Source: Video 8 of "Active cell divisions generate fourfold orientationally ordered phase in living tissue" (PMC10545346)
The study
The authors film living embryos of the crustacean Parhyale hawaiensis by multiview light-sheet microscopy from about three days after egg lay, project the curved single-layered trunk ectoderm onto a plane, track cells, and ask how cell divisions relate to tissue flow and to the ordering of cells.

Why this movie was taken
It is a close-up of one cell around the time of its division, part of the analysis of division axes in the trunk ectoderm. The embryo is transgenic with a fluorescent nuclear marker (greyscale; bright areas are nuclei). Going by the matching figure, the magenta line is the anterior-posterior body axis and the cyan line the presumptive division axis, or in the final image the actual division axis. The black outlines are probably computed (Voronoi) cell boundaries rather than a membrane stain; the file does not say. Single panel, 16 frames; the printed clock runs from -40 to 35 min, about 5 min per frame. Time zero is probably the division, but this is not stated. Scale bar 5 µm.

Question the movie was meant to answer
How is the presumptive division axis of a cell oriented relative to the anterior-posterior axis over time, before and up to division?

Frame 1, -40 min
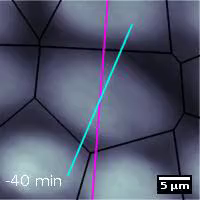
This is the trunk ectoderm of a *Parhyale* embryo, a single-layered sheet whose cells proliferate as the body elongates. Earlier work in this species shows these cells forming transverse rows, one per parasegment, that go through two rounds of division along the anterior-posterior axis, stacking daughters head-to-tail and adding rows to each parasegment (PMC5929908). In animal cells generally, division direction is set by the spindle: centrosomes move to opposite sides of the nucleus, chromosomes line up on a plate across the spindle, and the daughter sets separate at right angles to that plate. Cell shape, tension and polarity cues can all steer it. The experiment asks whether this cell's axis matches the body axis early or turns toward it as division nears.

At -40 min the central cell is probably in late interphase. The nuclear marker fills one broad, smooth, undivided nucleus, with no condensed plate and a weaker, more spread signal than in the two neighbours below it. The nucleus is stretched obliquely, mostly across the body axis, about 1.6 times longer than wide, and the presumptive division axis runs along its short dimension, about 19° from anterior-posterior. That axis is therefore probably inferred from nuclear shape, since no spindle is labelled. The outlines, if computed from nuclear positions, cannot reveal true cell shape.

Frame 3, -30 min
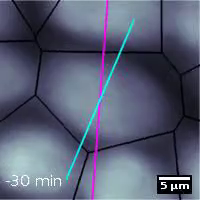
The cell is still in interphase, or at most at the very start of mitotic preparation, and its presumptive division axis has held steady for ten minutes at roughly 18–19° from anterior-posterior. The nucleus has become slightly rounder, from about 1.6 to 1.5 times longer than wide: its tapered end has drawn in and the flank beside it bulges outward, mostly by -35 min. The marker still fills one undivided nucleus with no condensed plate.

The nucleus changes shape without visibly swelling, since its projected area stays near 165 µm². In cultured cells nuclear shape begins to fluctuate in late G2 and early prophase as chromatin condenses (PMC10338514), so this may be early preparation for division, but a small tilt or movement in depth could produce the same change in the projected sheet. Because the axis stayed put while the nucleus changed shape, any orienting bias was either already present or is not yet acting; without a labelled spindle the movie cannot tell these apart.

The outline corners shift slightly, which, if they are Voronoi boundaries, reflects small relative movements of nuclei and is not evidence of neighbour exchange.

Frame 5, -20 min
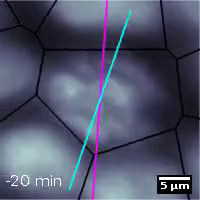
The cell has entered mitosis and is now in prophase or early prometaphase. Its nuclear signal was still smooth at -25 min; by -20 min it has broken into bright clumps and strands with darker gaps, so visible condensation took about one frame. The marker therefore probably follows chromatin, as a histone fusion would. Condensins typically compact chromosomes at this stage so that they can be moved without tangling. The neighbouring nuclei stay smooth, so this cell is entering mitosis without them.

The chromosomes have not yet formed a plate, and without a membrane or spindle label I cannot tell whether the nuclear envelope has broken down. The strongest signal has also drawn in from one end of the nucleus.

The presumptive axis goes from about 19° to 22° and then 15° from anterior-posterior. The nucleus keeps rounding over these frames, from about 1.5 to 1.4 times longer than wide by -25 min, and its own long axis tilts the same way before the signal turns patchy at -20 min. These small swings therefore probably follow changes in a nuclear outline whose long axis is becoming poorly defined, and are not evidence of a turning spindle. The cell carries roughly the same near-axial bias into mitosis, although centrosome positions remain unseen.

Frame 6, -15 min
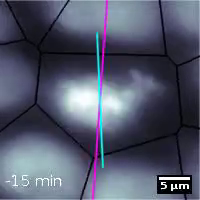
The cell is now in prometaphase or reaching early metaphase. In five minutes its scattered chromatin has drawn into one compact, much brighter mass stretched across the body axis, leaving the rest of the former nuclear area dark. This probably means the nuclear envelope has broken down and spindle microtubules are gathering the chromosomes, though neither is labelled. A fainter, ragged arm off one end is probably chromosomes not yet drawn into the plate, or lying out of focus. The neighbours still have smooth interphase nuclei.

The presumptive axis has swung about 20°, from 15° on one side of anterior-posterior to about 6° on the other. The ragged arm accounts for the crossing: with the arm included the chromatin tilts 8–9° to that side, whereas its bright core lies within about 3° of square to the body axis. The crossing is therefore probably not a spindle turn, and the axis now seems to follow condensed chromosomes instead of a nuclear outline. If the core is a forming plate seen edge-on, a spindle at right angles to it would separate the daughters nearly head-to-tail.

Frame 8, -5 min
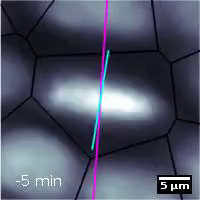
The cell has assembled a metaphase plate and is holding it. By -10 min the ragged arm has gone and its chromosomes have joined one straight bar across the body axis, about 16 µm long and 5 µm thick, and at -5 min the bar is still unsplit. From scattered, condensing chromatin to a complete plate thus took no more than about ten minutes. In other animal cells the spindle checkpoint holds this stage until every kinetochore is attached, probably what the cell is waiting for here.

The presumptive axis, at right angles to the plate, lies about 6° from anterior-posterior on its original side and stays there for both frames, matching the plate's own tilt to within a degree or two. With the last chromosomes gathered in, the crossing seen at -15 min has gone too; the smaller net shift from about 20° could still be real, or could reflect the change from nuclear outline to plate. A plate seen edge-on implies a spindle lying in the sheet, poised for nearly head-to-tail division. The outlined cell is wider across that axis, which argues against simple long-axis orientation, but only if the outlines reflect true shape.

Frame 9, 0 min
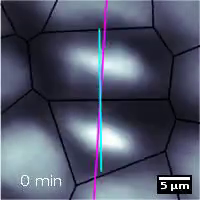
The cell has divided its chromosomes between two daughters. Within five minutes, the plate has split into two compact sets about 12 µm apart, so this is late anaphase or telophase. Sister chromatids probably separated once the checkpoint was satisfied, then were drawn toward the poles as the spindle lengthened. Each set is still condensed and narrower than the metaphase plate, so interphase nuclei have not re-formed. Time zero is evidently the first frame with two sets.

The drawn line now probably joins the daughters, and it lies about 4–5° from anterior-posterior, on the other side from -5 min; the centres of the two chromatin sets themselves lie within about 1° of the body axis. Division was thus nearly head-to-tail, and the plate predicted it to within about 6–10°. One set leans only about 8° from transverse, close to the plate's 5°, while the other leans about 15°, so the second may have tilted while separating.

The new boundary bisects the drawn line at right angles, as a Voronoi edge would, and so is not evidence of completed cytokinesis. The neighbours remain in interphase.

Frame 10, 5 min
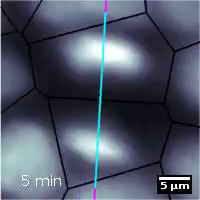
The daughters are still moving apart, but much more slowly. The two chromatin sets are now about 15 µm apart, having gained roughly 3 µm in five minutes after reaching 12 µm within the previous interval. The cell is therefore probably in telophase, with the last of spindle elongation, and perhaps a closing cleavage furrow, pushing the sets outward; neither structure is labelled.

The drawn line joining the daughters now lies on the anterior-posterior axis to within about 1°, while the centres of the chromatin sets lie about 3–4° off it, on the metaphase side. Both measures turn the same way by about 4–5°, because the two sets have shifted sideways by roughly a micrometre relative to each other. The pair therefore rotates slightly after the chromosomes separate, but its alignment can be read only to within a few degrees, and nothing here shows that the rotation brings it closer to the body axis.

Both sets are still compact and elongated across the axis, and the same one still leans more. One is slightly brighter and the other slightly dimmer than at 0 min, a small and opposite change more likely to reflect depth than shared decondensation. Rounded interphase nuclei have not yet re-formed.

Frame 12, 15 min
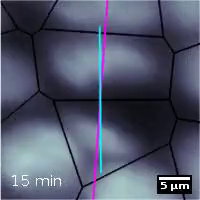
The daughters are leaving mitosis and re-forming interphase nuclei. Both chromatin sets dim together, mostly by 10 min, while the neighbours keep their brightness. That favours real decondensation over bleaching. The same chromatin is probably loosening within new nuclear envelopes, which typically import protein and swell, although no envelope is labelled. The better-seen daughter fits this: its compact bar has become a broad, lobed nucleus about 16 µm across, still long across the body axis. Its sister is fainter, oblique and less clearly enlarged, perhaps lying deeper.

Separation has ended. The nuclei hold their spacing to 10 min, then move roughly 2–3 µm closer by 15 min. Spindle disassembly probably lets them recentre in their own cells, and a neighbour's nucleus is also crowding in behind the fainter daughter.

The drawn line joining them drifts from about 1° to 5° off anterior-posterior, and the centres of the nuclei turn the same way, so the pair is still shifting as the nuclei re-form, though it remains essentially head-to-tail.

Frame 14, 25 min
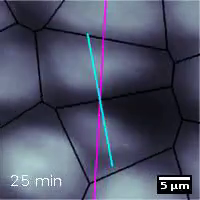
The daughters are settling into interphase, and the line joining their nuclei has turned away from the body axis. It holds at about 4° off anterior-posterior to 20 min, then jumps to nearly 14° by 25 min, while the body axis barely tilts and the neighbours do not swing round with it. So this is not rotation of the whole sheet. The turn needs each nucleus's centre to shift only about a micrometre sideways, in opposite directions. Probably the nuclei are recentring, or neighbours are pushing them.

The better-seen nucleus is also losing its lobes and fading at one end, so part of the jump may be a shift in its measured centre rather than movement. The boundary between the daughters turns with the line, as a Voronoi edge would, and is not independent evidence.

Both daughters dim further while the bright adjoining nucleus does not, which fits continuing decondensation. Their spacing shrinks by about another micrometre by 20 min, then holds. The pair is still mainly head-to-tail, but daughter position is now a poorer record of spindle direction than at 0–5 min.

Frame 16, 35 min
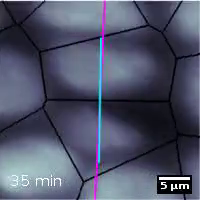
The daughters are in early interphase, and their nuclei have come back into line with the body axis. The line joining them stays about 12–14° off anterior-posterior until 30 min, then falls to roughly 2° by 35 min. The turn I described at 25 min was therefore a passing displacement, or partly a shift in measured centres. The better-seen nucleus has regained signal at its faded end and is now a smooth oval, still long across the axis. That probably reflects nuclear rounding and recentring, or a change in depth. Its sister remains faint and oblique.

A nucleus in the adjoining row has slid sideways by a few micrometres relative to the pair. If the outlines are Voronoi boundaries, this explains the contact lost at one corner of the better-seen daughter and the one gained at the opposite corner, without proving junction exchange.

Overall, the cell moved from a predicted axis of about 20° to a nearly axial division, leaving its daughters head-to-tail.

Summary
In this trunk ectoderm, one cell replaces itself with two daughters stacked head-to-tail, while its visible neighbours stay in interphase. From -40 to -25 min its nucleus is smooth, undivided and stretched obliquely across the body axis, rounding slightly without visible swelling. Chromatin condenses visibly by -20 min, gathers into one mass by -15 min and forms a straight plate across the body axis at -10 to -5 min. By 0 min the plate has split into two sets about 12 µm apart, reaching about 15 µm at 5 min. The unlabelled spindle probably drives this separation, at right angles to the plate. The chromatin sets dim from 10 min, and by 15 min the better-seen daughter has a broad nucleus, which fits decondensation and mitotic exit. The pair moves about 3 µm closer, turns to 12–14° off the body axis at 25–30 min and returns to about 2° by 35 min. Cytokinesis and neighbour exchange cannot be judged, because the outlines are probably computed from nuclei.

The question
The presumptive axis lies about 18–22° from anterior-posterior from -40 to -25 min and 15° at -20 min. It crosses to about 6° on the other side at -15 min, then lies about 6° off on its original side at -10 and -5 min. At 0 min the drawn axis is 4–5° off on the other side, and the chromatin sets themselves are within about 1° of the body axis. So the cell has a near-axial bias early and aligns more closely around plate formation. The movie answers this partly: clearly from -10 to 0 min, when a plate and then two sets define the axis to within a few degrees. Earlier values probably follow nuclear shape, and the -15 min crossing comes from a ragged arm of chromatin outside the forming plate, whose core already lies nearly square to the body axis. One cell cannot establish a rule.

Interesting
First, the cell divides across the long dimension of its interphase nucleus, and of its outline at metaphase. Polarity or tension may override long-axis orientation; in *Drosophila* epithelium, anisotropic stress can reorient division in metaphase and override interphase elongation (PMC11165716), though there it acts by elongating the metaphase cell. I am confident about the nucleus, less so about the cell. A membrane marker with labelled centrosomes, plus laser cuts to change tension, would test this.

Second, the two chromatin sets separate unequally square to the axis: at 0 min one leans about 8° from transverse, near the plate's 5°, and the other about 15°. The pair also turns by about 4–5° between 0 and 5 min, and later turns away and returns by 35 min. One set may tilt in anaphase, and neighbours may then push the nuclei. The unequal lean is fairly clear; the turns are less certain, since drawn and chromatin centres differ by 3–4° just after division. Labelled microtubules and three-dimensional tracking of many pairs would help.

Third, the sisters look different: from 15 min one nucleus is broad and transverse, the other faint and oblique. They may differ in depth, crowding or decondensation. Depth is my leading guess, with low confidence. Measuring nuclear volume and total marker in the original three-dimensional stacks would separate these.

